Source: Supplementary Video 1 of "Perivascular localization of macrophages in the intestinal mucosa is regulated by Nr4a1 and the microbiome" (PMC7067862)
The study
The authors use spinning-disk confocal intravital microscopy in living, anaesthetised mice to look at where monocytes and macrophages sit in the small and large intestine, and what influences their location, turnover and function.

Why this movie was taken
It is part of the basic description of the uninjured, untreated gut. The mouse is a Cx3cr1-GFP/+ Ccr2-RFP/+ double reporter. Green is CX3CR1 (mainly macrophages), red is CCR2 (mainly classical monocytes, though some other immune cells also carry it); cells with both reporters can look orange or yellow. Blue is CD31, marking blood vessels. The field is most likely the colonic lamina propria; the file does not state the region. Single panel, with a printed clock running from 0 to about 8 min 55 s, about 10 s between distinct images (estimated). Scale bar 50 µm.

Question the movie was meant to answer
Where are the CCR2 and CX3CR1 cells relative to each other and to the vessels, and does either population move or change shape during the recording?

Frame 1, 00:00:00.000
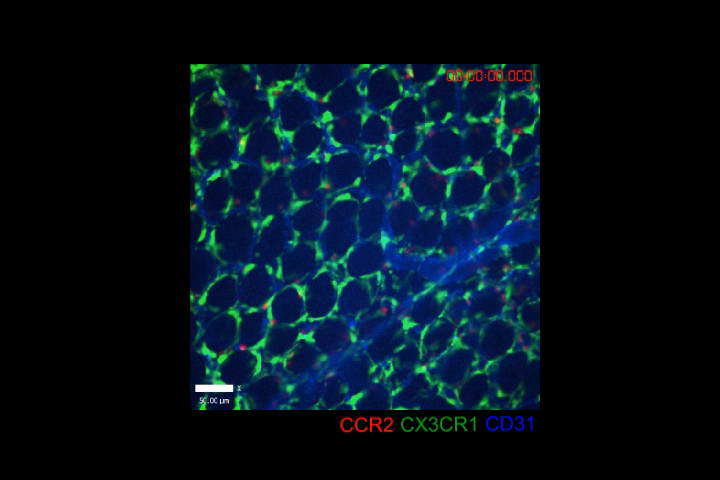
The mucosa is seen end-on, probably in the colon: the unlabelled rounded spaces, mostly about 35–50 µm across, are most likely epithelial crypts in cross-section. Lamina propria fills the narrow seams between them. CX3CR1-bright cells, mostly macrophages, occupy these seams as a near-continuous lattice, their stretched, branched bodies moulded around the crypt bases or walls and thickened where several crypts meet. From other work, such macrophages clear dying cells and stray bacteria and support the epithelium, and in the adult gut CCR2-positive blood monocytes maintain the lamina propria macrophage pool (PMC5805689), losing CCR2 and gaining CX3CR1 as they mature.

CD31 outlines capillaries threading the same seams, plus wider vessels crossing the field obliquely, perhaps draining venules, since CD31 staining in mouse colon marks capillaries and small veins but few arteries (PMC10272736). Many macrophages therefore lie against or close to endothelium, though there is little room here to be far from it.

CCR2 cells are far fewer, small and compact, scattered singly beside macrophages and vessels. Some carry both reporters and could be maturing monocytes, although overlap in depth could mimic this. The tissue looks like a resting mucosa, with no CCR2 clusters suggesting inflammatory recruitment. One frame cannot show movement; the recording will test whether CCR2 cells patrol while macrophages stay put, and whether macrophage processes move.

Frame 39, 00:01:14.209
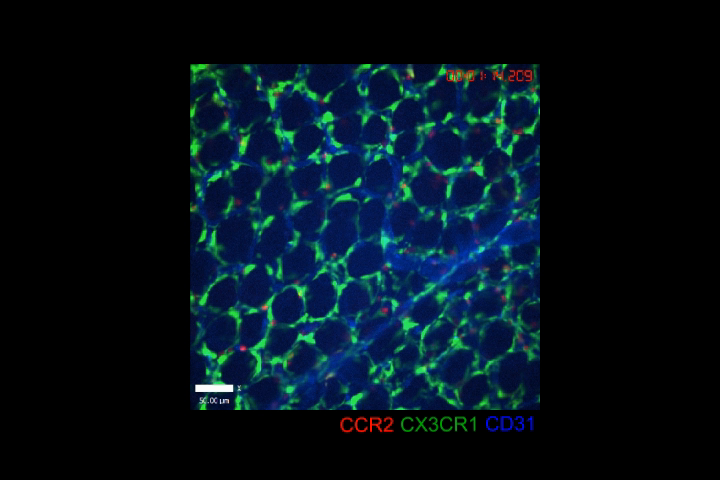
Most cells of both populations hold their positions over these 74 seconds, but one CCR2 cell arrives. It appears between 0:44 and 0:59 at a crypt junction, against a capillary and between CX3CR1 macrophages, where only faint signal lay before. Neighbouring CCR2 cells do not brighten, so a general focus change is unlikely. It came either along the capillary or up or down into the plane; no approach is seen.

The wide CD31-lined vessel also carries brief signals. A weak spot at 0:59 and a brighter one at 1:14, in both reporter channels and about 12 µm apart, lie over it. They could be a monocyte slowing on the wall, or two passing cells.

The other CCR2 cells stay beside the same macrophages and capillaries. Patrolling monocytes in other small vessels cover about 9–17 µm a minute (PMC5742122), which would show at this scale, but those are mostly CCR2-negative. These CCR2 cells are probably lodged in the tissue or held on endothelium.

The CX3CR1 macrophages keep the same bodies and main branches around the same crypts, as expected of resident cells anchored in the narrow lamina propria. Fine process movements could be too small to resolve here.

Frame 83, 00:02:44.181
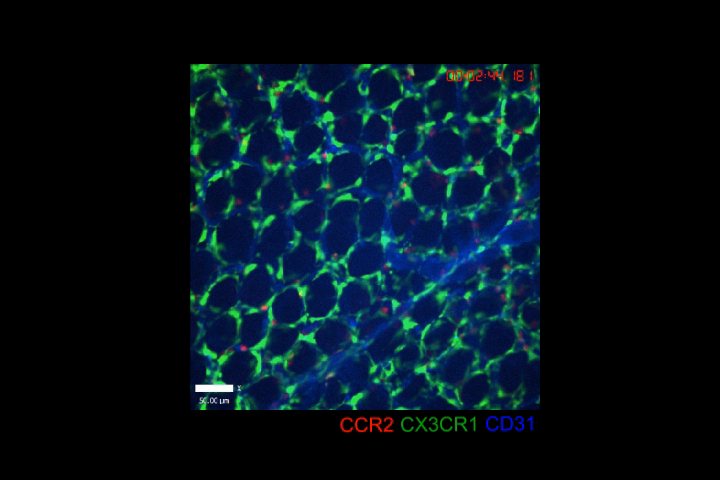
A CCR2 cell that also carries CX3CR1 settles on the wide CD31-lined vessel at 1:29. It was absent there before, and lies about 25 µm along the vessel from the spot seen at 1:14, so it is probably that cell slowed and caught by the wall. It then shifts only about 6 µm by 2:44 and dims. This looks like a monocyte adhering to endothelium, although one plane cannot prove it is inside the lumen.

The CCR2 cell that arrived earlier at the crypt junction stays beside its capillary and brightens steadily. Its neighbours do not, so it is probably centring itself in the plane; RFP could not accumulate so quickly.

The remaining CCR2 cells keep the same macrophage and capillary neighbours for another 90 seconds, and crypts and vessels move by less than about 1 µm, so gut motion is not hiding displacement. Most therefore look lodged, not patrolling.

The CX3CR1 macrophages keep their bodies and main branches around the same crypts. They probably survey locally through fine processes, below what this field can resolve.

A few faint, stationary CCR2 signals overlie the crypt profiles rather than the seams. They may be cells above or below this plane, or leukocytes within the epithelium; without an epithelial marker, this cannot be settled.

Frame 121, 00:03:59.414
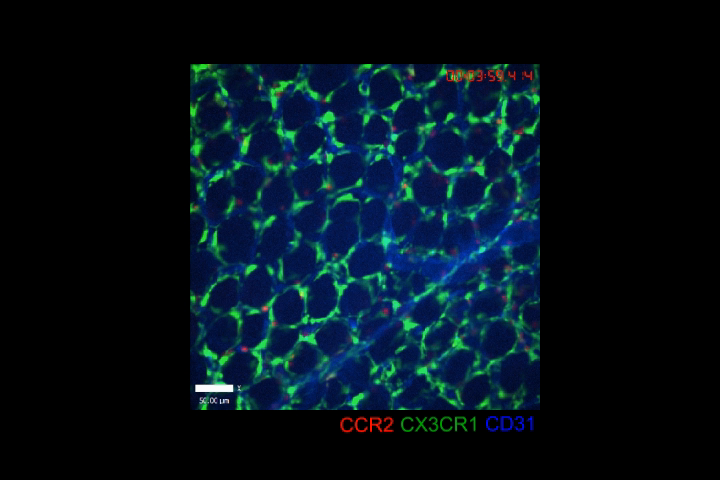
Most cells of both populations remain in place, but CCR2 cells now both leave and arrive. The cell at the crypt junction starts to shift by 3:14, stretches about 4 µm sideways between the macrophages at 3:29, and is gone at 3:44, leaving only the faint signal that lay there before it came. It had stayed at least two and a half minutes. Neighbouring CCR2 cells keep their signal, so focus drift or bleaching is an unlikely cause. At 3:44 a brief CCR2 spot lies about 50 µm away, at the next junction on the same CD31 capillary, and at 3:59 an elongated CCR2 signal lies a further 25 µm on, along a CX3CR1 strand beside a crypt. This could be one cell carried or crawling away, but 15 seconds between images leaves the link unproven.

A second CCR2 cell arrives on the wide vessel. A bright spot at the edge of the field over that vessel at 2:59 is followed at 3:14 by a CCR2 cell about 33 µm further along, which then creeps only about 3 µm by 3:59. It behaves like a cell caught by the vessel wall. The one that settled on this vessel earlier stays attached.

So some CCR2 cells exchange within minutes, probably through the vessels, while the CX3CR1 macrophages keep their bodies and main branches even beside these events.

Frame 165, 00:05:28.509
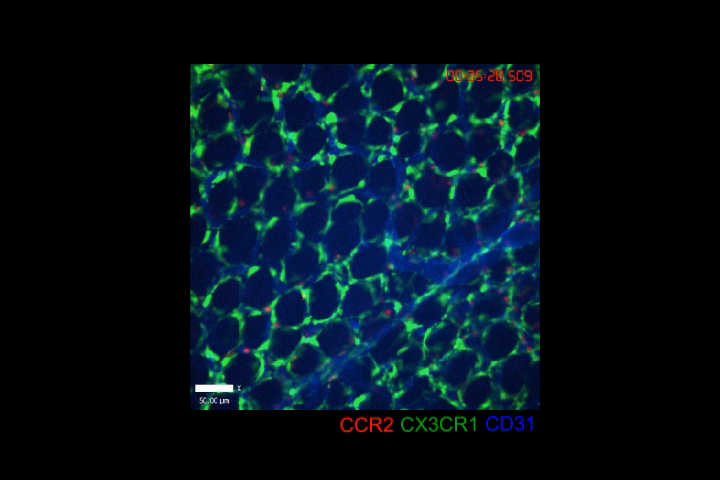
The macrophage lattice does not visibly rearrange over these 89 seconds, but two CCR2 cells are still active. The elongated CCR2 signal lying along a CX3CR1 strand beside a crypt stays from 3:59, is brightest at 4:43–4:58, and is gone by 5:13, leaving the strand unchanged. A CCR2 cell therefore probably lay against a macrophage for about a minute and then moved on or out of the plane; the drawn-out shape fits a cell squeezing through the seam.

The newly arrived CCR2 cell on the wide vessel creeps about 5 µm along it, roughly 3 µm a minute. That is slower than patrolling monocytes in other small vessels, and suits firm adhesion with slow crawling. The cell carrying both reporters further along the same vessel stays attached.

Crypts, vessels and cells also shift together by about 3 µm, which is slow movement of the whole tissue (or stage) and not migration. Relative to their neighbours, the other distinct CCR2 cells stay put, many now for more than five minutes, as expected of cells held in the lamina propria or firmly attached to endothelium.

Cells carrying both reporters keep a similar balance of CCR2 and CX3CR1 signal. This says little about maturation, which in transferred gut monocytes takes days (PMC6642215). The macrophages show no resolvable extension or retraction of their main branches.

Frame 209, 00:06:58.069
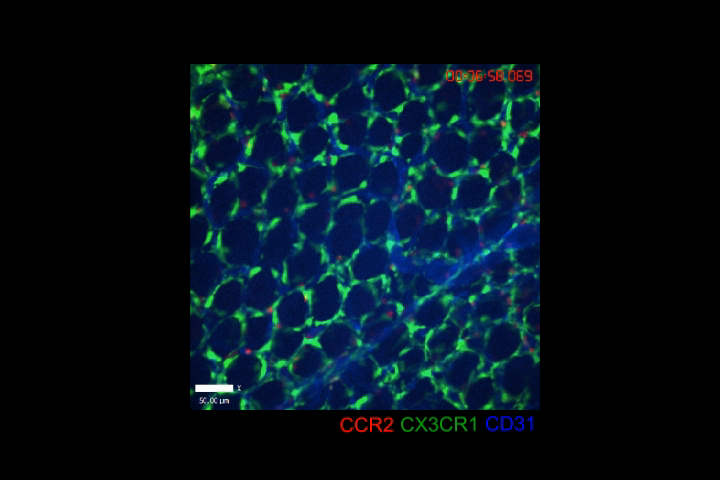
Resident macrophages and most CCR2 cells stay in place over these 90 seconds, while the vessels carry brief CX3CR1 traffic. At 5:58 a bright CX3CR1 spot lies on the wide vessel beside the attached cell that carries both reporters, and at 6:13 an elongated CX3CR1 signal fills a stretch of capillary between two crypt junctions; neither is there 15 seconds before or after. These are probably CX3CR1-bright blood monocytes passing through, since resident macrophages do not come and go so fast.

The CCR2 cell that had been creeping along the wide vessel now moves only about 1 µm, and the cell with both reporters also stays attached, so both look firmly adherent. The whole mucosa slides about 3 µm further as one sheet, probably through slow gut or stage movement. Relative to crypts and vessels, the other distinct CCR2 cells stay in place, many now for nearly seven minutes. They are probably held by adhesion to matrix, macrophages or endothelium. Their closeness to macrophages does not prove a lasting interaction, because CX3CR1 cells line almost every seam.

The macrophages keep their bodies and main branches. In other work, colonic CX3CR1 macrophages stayed sessile even beside a burn injury (PMC8674319), so stillness alone does not show that the tissue is undisturbed. The faint, diffuse CCR2-channel signal over most of these crypts persists, so passing blood cells are unlikely to explain it; out-of-plane cells, leukocytes in the epithelium or tissue autofluorescence remain possible.

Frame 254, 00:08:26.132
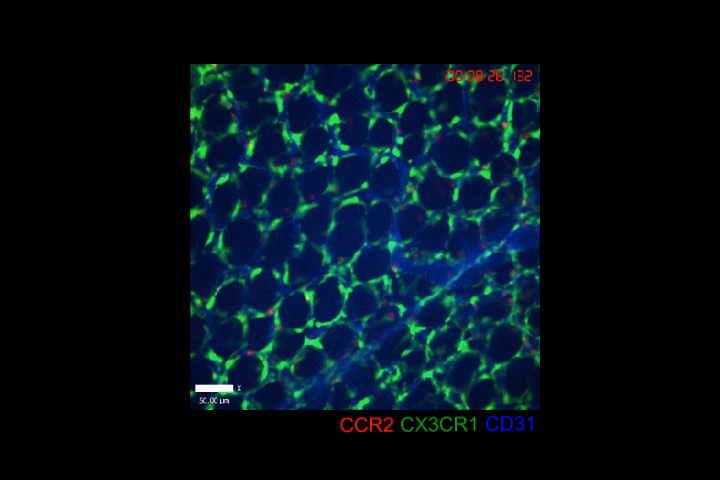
Resident macrophages and most CCR2 cells again hold their places for 88 seconds, while the mucosa slides roughly another 2–3 µm as one sheet. CCR2 cells at crypt junctions keep the same macrophage and capillary neighbours, many now for more than eight minutes, so in this resting tissue they behave as adherent or tissue-held cells, not patrolling ones. On the wide CD31-lined vessel, the CCR2 cell that came at 3:14 and the cell with both reporters that came at 1:29 both remain, the first creeping about 2 µm. The CX3CR1 macrophages keep their main branches, and their finer processes remain unresolved.

A new CCR2 signal appears at 7:27 beside a capillary, against a macrophage where crypt seams meet. It weakens in the next image, as a faint signal appears about 12 µm further along the same seam and stays. A CCR2 cell may be entering the plane and working along the capillary.

One brief signal differs. At 8:11 a bright CCR2 spot lies exactly over the attached CCR2 cell on the wide vessel, almost three times its usual signal for one image. The attached cell looks the same 15 seconds before and after, so a second CCR2 cell probably touched or passed it; its own RFP could not rise and fall so quickly. No cell is seen entering the lamina propria from this vessel.

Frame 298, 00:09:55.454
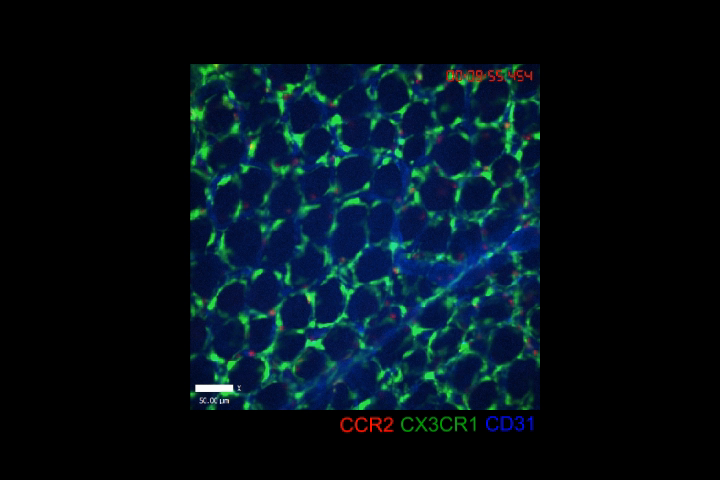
The CX3CR1 macrophage network and most CCR2 cells keep the same places for a final 89 seconds, but the vessels stay busy. On the wide vessel, the cell carrying both reporters, attached since 1:29, is last seen in place at 8:41. At 8:56 a brighter CCR2 spot lies about 8 µm from it, and from 9:10 both are gone. It probably let go after more than seven minutes, perhaps as another cell arrived, though it could have moved out of the plane.

Three other brief signals lie over the wide vessel: a compact spot in both reporter channels at 8:56, and at 9:40 a bright CCR2 spot at the vessel's bend and a fainter one in both channels further along. None has a match 15 seconds either side. CX3CR1 levels vary among blood monocytes in these reporters, so these are probably monocytes passing or briefly touching the wall. The CCR2 cell that came at 3:14 remains attached.

In a crypt seam, the CCR2 signal that appeared at 7:27 is now clearest about 12 µm further along its capillary, from 9:10 onward. One cell creeping along the capillary would explain this, but a second cell is possible.

The mucosa slides about 3 µm more as one sheet. Most CCR2 cells have held the same neighbours for nearly ten minutes, and the macrophages show no resolvable change in their main branches. No exit into the lamina propria is seen.

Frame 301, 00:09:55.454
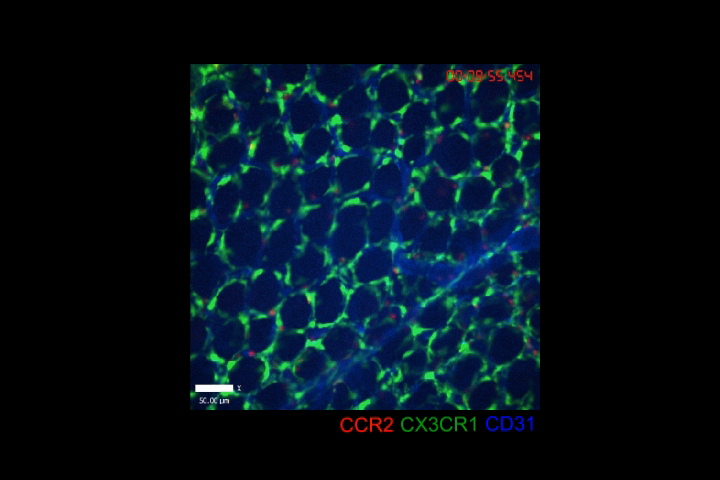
No biological time passes here: the printed clock is unchanged and every cell, crypt and vessel matches the previous image, so this is the last image held on screen. It adds no further evidence that cells stay still, and the observed period remains just under ten minutes.

Across that period, CX3CR1 macrophages formed a stable lattice around the crypts and close to capillaries, while most of the sparse CCR2 cells held their places among them. A small minority of CCR2 cells exchanged: one stayed at a crypt junction from 0:59 to 3:29, one lay along a crypt seam for about a minute, one held to the wide vessel for about seven minutes and left, and another arrived there at 3:14 and stayed. Brief spots over the same vessels are probably passing blood monocytes. This fits resident macrophages and tissue-held CCR2 cells, with slow trapping and release of a few monocytes by the vessel wall. The recording cannot show whether CCR2 cells mature into macrophages, which in other studies takes days, or exclude slow movement in depth and fine process motion below its resolution.

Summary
CX3CR1 macrophages line the narrow lamina propria between rounded spaces, probably colonic crypts, forming a lattice close to CD31 capillaries. From other work, such cells clear dying cells and bacteria, and CCR2 monocytes from blood maintain their numbers (PMC5805689). Sparse, compact CCR2 cells sit singly among them, some apparently carrying both reporters.

From 0:00 to 9:55 the lattice keeps its bodies and main branches, and most CCR2 cells keep the same neighbours. The whole mucosa slides together, gradually from about 3:00, by roughly 14 µm in total, so this displacement is not migration. A few CCR2 cells do exchange. One arrives at a crypt junction by 0:59 and leaves after 3:29. One lies along a crypt seam from 3:59 to 4:58. On the wide vessel, a cell with both reporters settles at 1:29 and is gone by 9:10, and a CCR2 cell arrives at 3:14, creeps about 13 µm and stays. Another CCR2 signal appears beside a capillary at 7:27. Brief spots cross the vessels. No cell is seen leaving blood for tissue. The pattern fits resident macrophages and mostly held CCR2 cells, with a few monocytes caught and released by vessel walls.

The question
The movie answers this partly. Position is fairly clear throughout: CX3CR1 cells ring the crypts, while CCR2 cells lie in the same seams, often beside macrophages and vessels. Single-plane images cannot say whether a CCR2 cell is inside a capillary, on it or next to it, and close packing makes contact likely by chance.

Large-scale movement is also clear. Of 56 CCR2-channel spots followed from start to end, 53 moved less than 3 µm once tissue drift was removed. The exceptions are the arrivals and departures above; the CCR2 cell on the wide vessel crawls at about 2 µm a minute, well below patrolling monocytes in other small vessels (9–17 µm a minute, PMC5742122). Macrophage main branches do not visibly change shape; fine-process movement remains unanswered.

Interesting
1. CX3CR1 signal follows the edge of the wide vessel as a long, thin line throughout. It could be perivascular macrophages, which form a chain around vessels in resting gut (PMC8674319), or a parallel small vessel or nerve. I am fairly sure of the alignment and less sure of its cause. Z-stacks with smooth-muscle, nerve and macrophage markers would test it.

2. Brief spots, mostly seen in one image only, lie over CD31-bright vessels at 1:14, 5:58, 6:13, 8:11, 8:56 and 9:40, some with CCR2, some with CX3CR1 and some with both. I am fairly confident that they are passing or touching blood monocytes, because the brightest all fall on vessels, which fill little of the field. Two cells then stay on the wide vessel for minutes, which suggests adhesion in uninflamed gut. Faster imaging with a plasma dye, and blocking integrins, would test this.

3. At 3:29–3:59 the CCR2 cell lost from a crypt junction is followed by spots about 50 and then 75 µm away in total, the first along the same capillary. It could be one cell travelling between two stops. Confidence is low; imaging every second would settle it.

4. Faint CCR2-channel signals persist over most of the crypts that show them, moving with the tissue, although a few fade. They could be leukocytes in the epithelium, cells outside the plane, or autofluorescence. Reporter-negative mice, E-cadherin staining and z-stacks would separate these.

